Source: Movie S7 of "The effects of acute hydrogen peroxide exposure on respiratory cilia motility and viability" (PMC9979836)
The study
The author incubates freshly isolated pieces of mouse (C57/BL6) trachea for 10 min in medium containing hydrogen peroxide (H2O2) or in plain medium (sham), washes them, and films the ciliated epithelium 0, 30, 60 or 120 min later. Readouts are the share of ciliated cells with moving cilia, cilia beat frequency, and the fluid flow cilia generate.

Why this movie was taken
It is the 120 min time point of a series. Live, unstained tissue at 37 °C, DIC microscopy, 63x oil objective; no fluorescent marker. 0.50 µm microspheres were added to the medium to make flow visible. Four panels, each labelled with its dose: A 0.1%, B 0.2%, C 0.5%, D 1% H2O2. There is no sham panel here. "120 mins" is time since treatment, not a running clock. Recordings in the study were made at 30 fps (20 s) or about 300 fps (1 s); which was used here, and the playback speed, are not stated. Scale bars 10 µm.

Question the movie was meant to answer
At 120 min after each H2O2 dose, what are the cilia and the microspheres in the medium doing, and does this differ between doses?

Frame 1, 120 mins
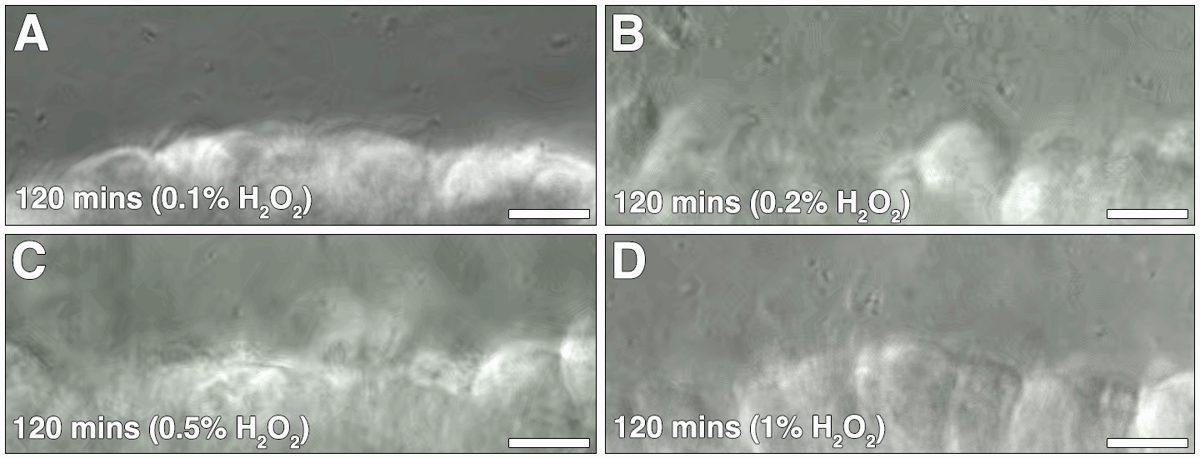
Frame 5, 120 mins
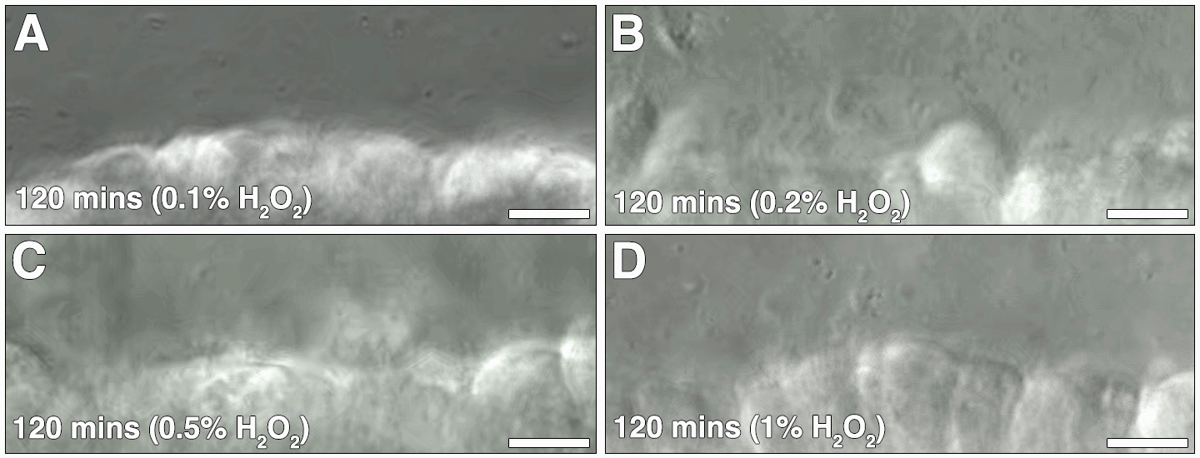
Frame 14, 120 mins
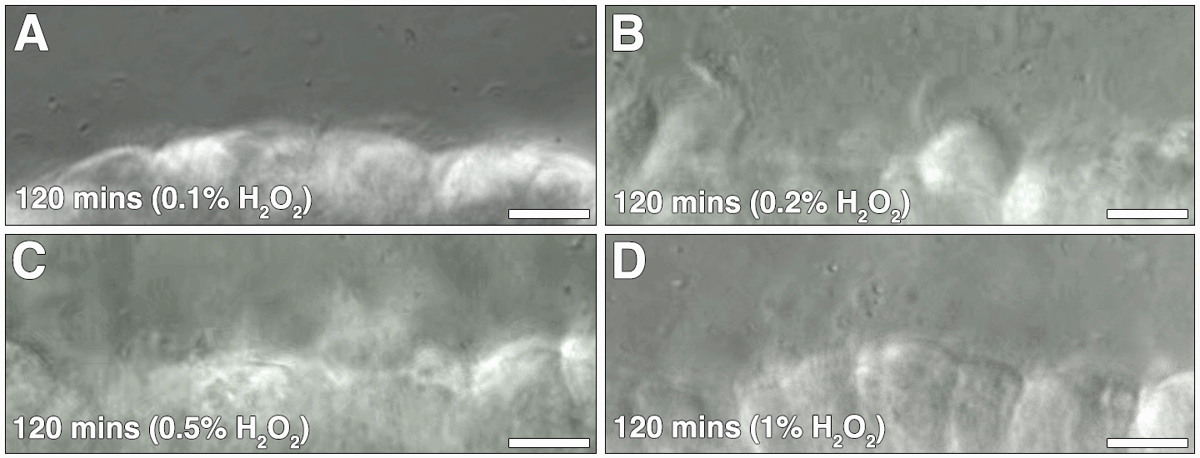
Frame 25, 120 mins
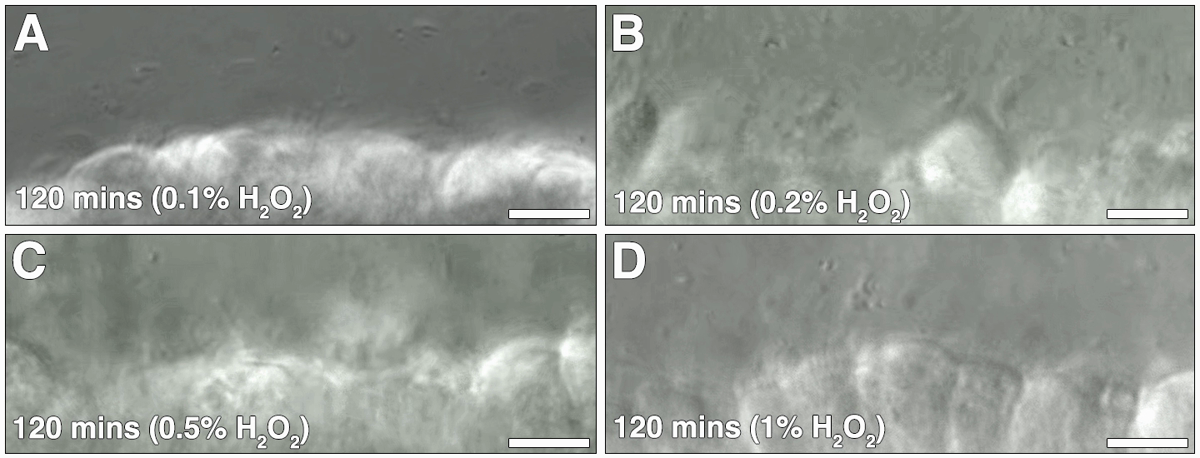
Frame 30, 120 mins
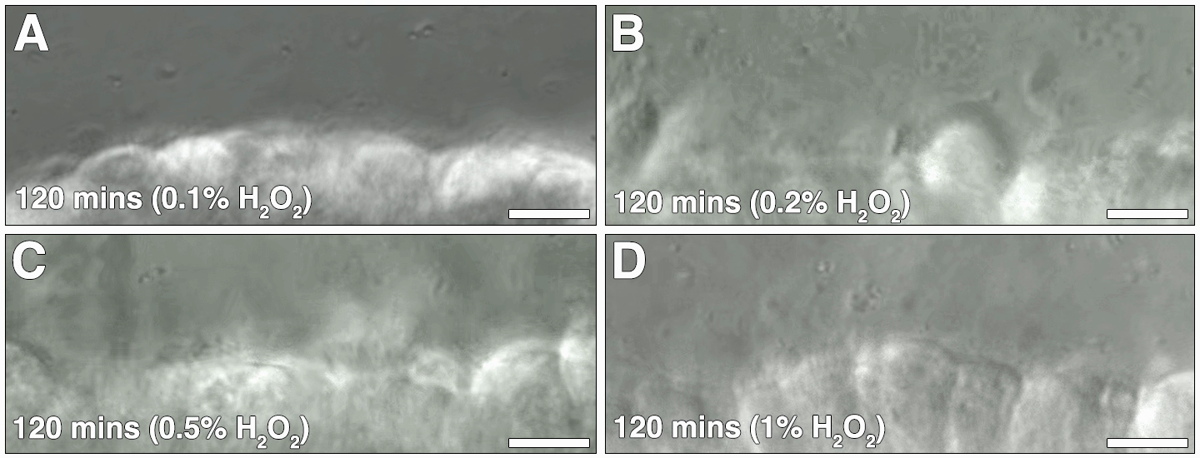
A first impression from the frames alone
Cilia move about as strongly as at 0.1% but move no fluid. Seen: the fringe changes from frame to frame over fixed cells at least as strongly as at 0.1%, yet haze and specks make no sustained advance. At 1% both fringe motion and flow are absent. Inference: transport and movement may fail at different doses, transport between 0.2% and 0.5% and movement between 0.5% and 1%. If so, scoring cells as motile or measuring beat frequency would underestimate lost clearance. Possible causes are lost coordination, symmetric or shortened strokes, too few active cells, or mucus loading.

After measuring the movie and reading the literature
Beads drift slowly after 0.5% peroxide
In the one field filmed two hours after 0.5% hydrogen peroxide, the cilia flicker about as strongly as after 0.1%, but the fluid is not still: beads on the left creep right and beads on the right creep left, so the flow largely cancels.

What cannot be tested comes first: there is one 0.5% field at 120 min, one focal plane and a low or unknown frame rate. Repeat, depth, stroke shape and cell-to-cell phase are out of reach.

The first reader saw cilia moving at 0.5% about as strongly as at 0.1%, with no transport. The motion is there: the strongest frame-to-frame changes match the 0.1% panel (p99 9.63 against 8.88) and far exceed 1% (2.55), although a smaller share of the edge is active (0.69 against 0.83).

The claim of no advance does not hold. In panel C, 15 of 17 bead groups on the left move right and 7 of 8 on the right move left; the same test on the 1% field finds nothing (p=0.75). The signs hold in both halves of the movie, and beads can be followed by eye. None of 19 other panels, including four sham panels, shows a significant reversal of this kind.

Several measurements point the other way. Whole-field cross-correlation peaks at zero displacement. The net mean is small, 0.46 px/frame. Without merging, only 25 of 37 and 14 of 21 tracks agree. The Brownian and 1% fields also have small non-zero means. The first reader was therefore right that net transport is poor; it is the absence of directed motion that fails.

I read this as weak flow with no common direction in this field. What causes it is untested. Patches beating in different directions would do it, and so would a folded surface pumping out of the focal plane, which I rate slightly more likely because fluid arriving from both sides must leave in depth. Nothing here ties the pattern to peroxide.

The proposed gap between doses for losing transport and losing motion is contradicted by the paper's averages: at 120 min, 0.2% and 0.5% are similar in bead velocity and directionality. The paper's better example of beating without flow is 0.5% at 60 min.

The broader lesson is already in the paper, which describes a disconnect between beat frequency and flow and suggests lost coordination or altered beat pattern. Disordered bead directions in mouse trachea (PMC8008965) and swirling flow at low ciliary density (PMC7242329; PMC12779159) are known. What remains is one unreported detail in one field, worth a check with bead tracking at several depths.

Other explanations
1) Tissue folding or out-of-plane pumping with the focal plane catching a return flow. For: hazy, partly en-face fringe; fluid arriving from both sides and sinking on the left must leave the plane. Against: nothing measured. About 40%.
2) Cilia move but transport nothing (first reader). For: zero-peaked cross-correlation, low mean. Against: opposed directed groups. About 10%.
3) Chamber drift or convection. For: small non-zero means in D and the Brownian movie. Against: opposite signs within one field. About 10%.
4) Tracking artefact from haze and compression. Against: beads followed by eye, several tracker settings, negative D. About 5%.
Lost coordination, altered stroke, too few active cells and mucus loading cannot be separated here. The threshold idea (transport lost between 0.2 and 0.5%) is contradicted by group means at 120 min: velocity and directionality are similar at 0.2% and 0.5% (Fig 2, a check, read from the plot).

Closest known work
Nearest: PMC9979836 (source, opened): already reports the beating-flow disconnect, as dose averages. PMC8008965 (opened, passages): nNOS-deficient mouse trachea, beads slow and poorly coordinated with uncoordinated beating; genetic cause. PMC7242329 (opened, passages): human bronchial cultures and model, swirls at low ciliary density, aligned flow at high density. PMC12779159 (opened, passages): simulated cilia clusters give local swirls. PMC5510807 (opened, passages): bead-derived shear as efficiency index. None of the passages read shows peroxide with opposed drift in one field; that single-field detail is all that is left. Chilvers 2003, Raidt 2014, Honda 2014: only as cited by the source.

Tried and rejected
Field cross-correlation as proof of no flow: static haze dominates and opposed drifts cancel. Raw track counts as independent beads: DIC lobes and broken tracks double-count, so 59 tracks became 26 groups. CBF from spectra: Nyquist 15 Hz at an assumed 30 fps, with power at that limit. First regional sham run returned nothing; rerun succeeded. Left-right differences in magnitude without sign change also occur in other panels (60 min B, 30 min A), so a regional difference alone is not unusual; the sign reversal is.

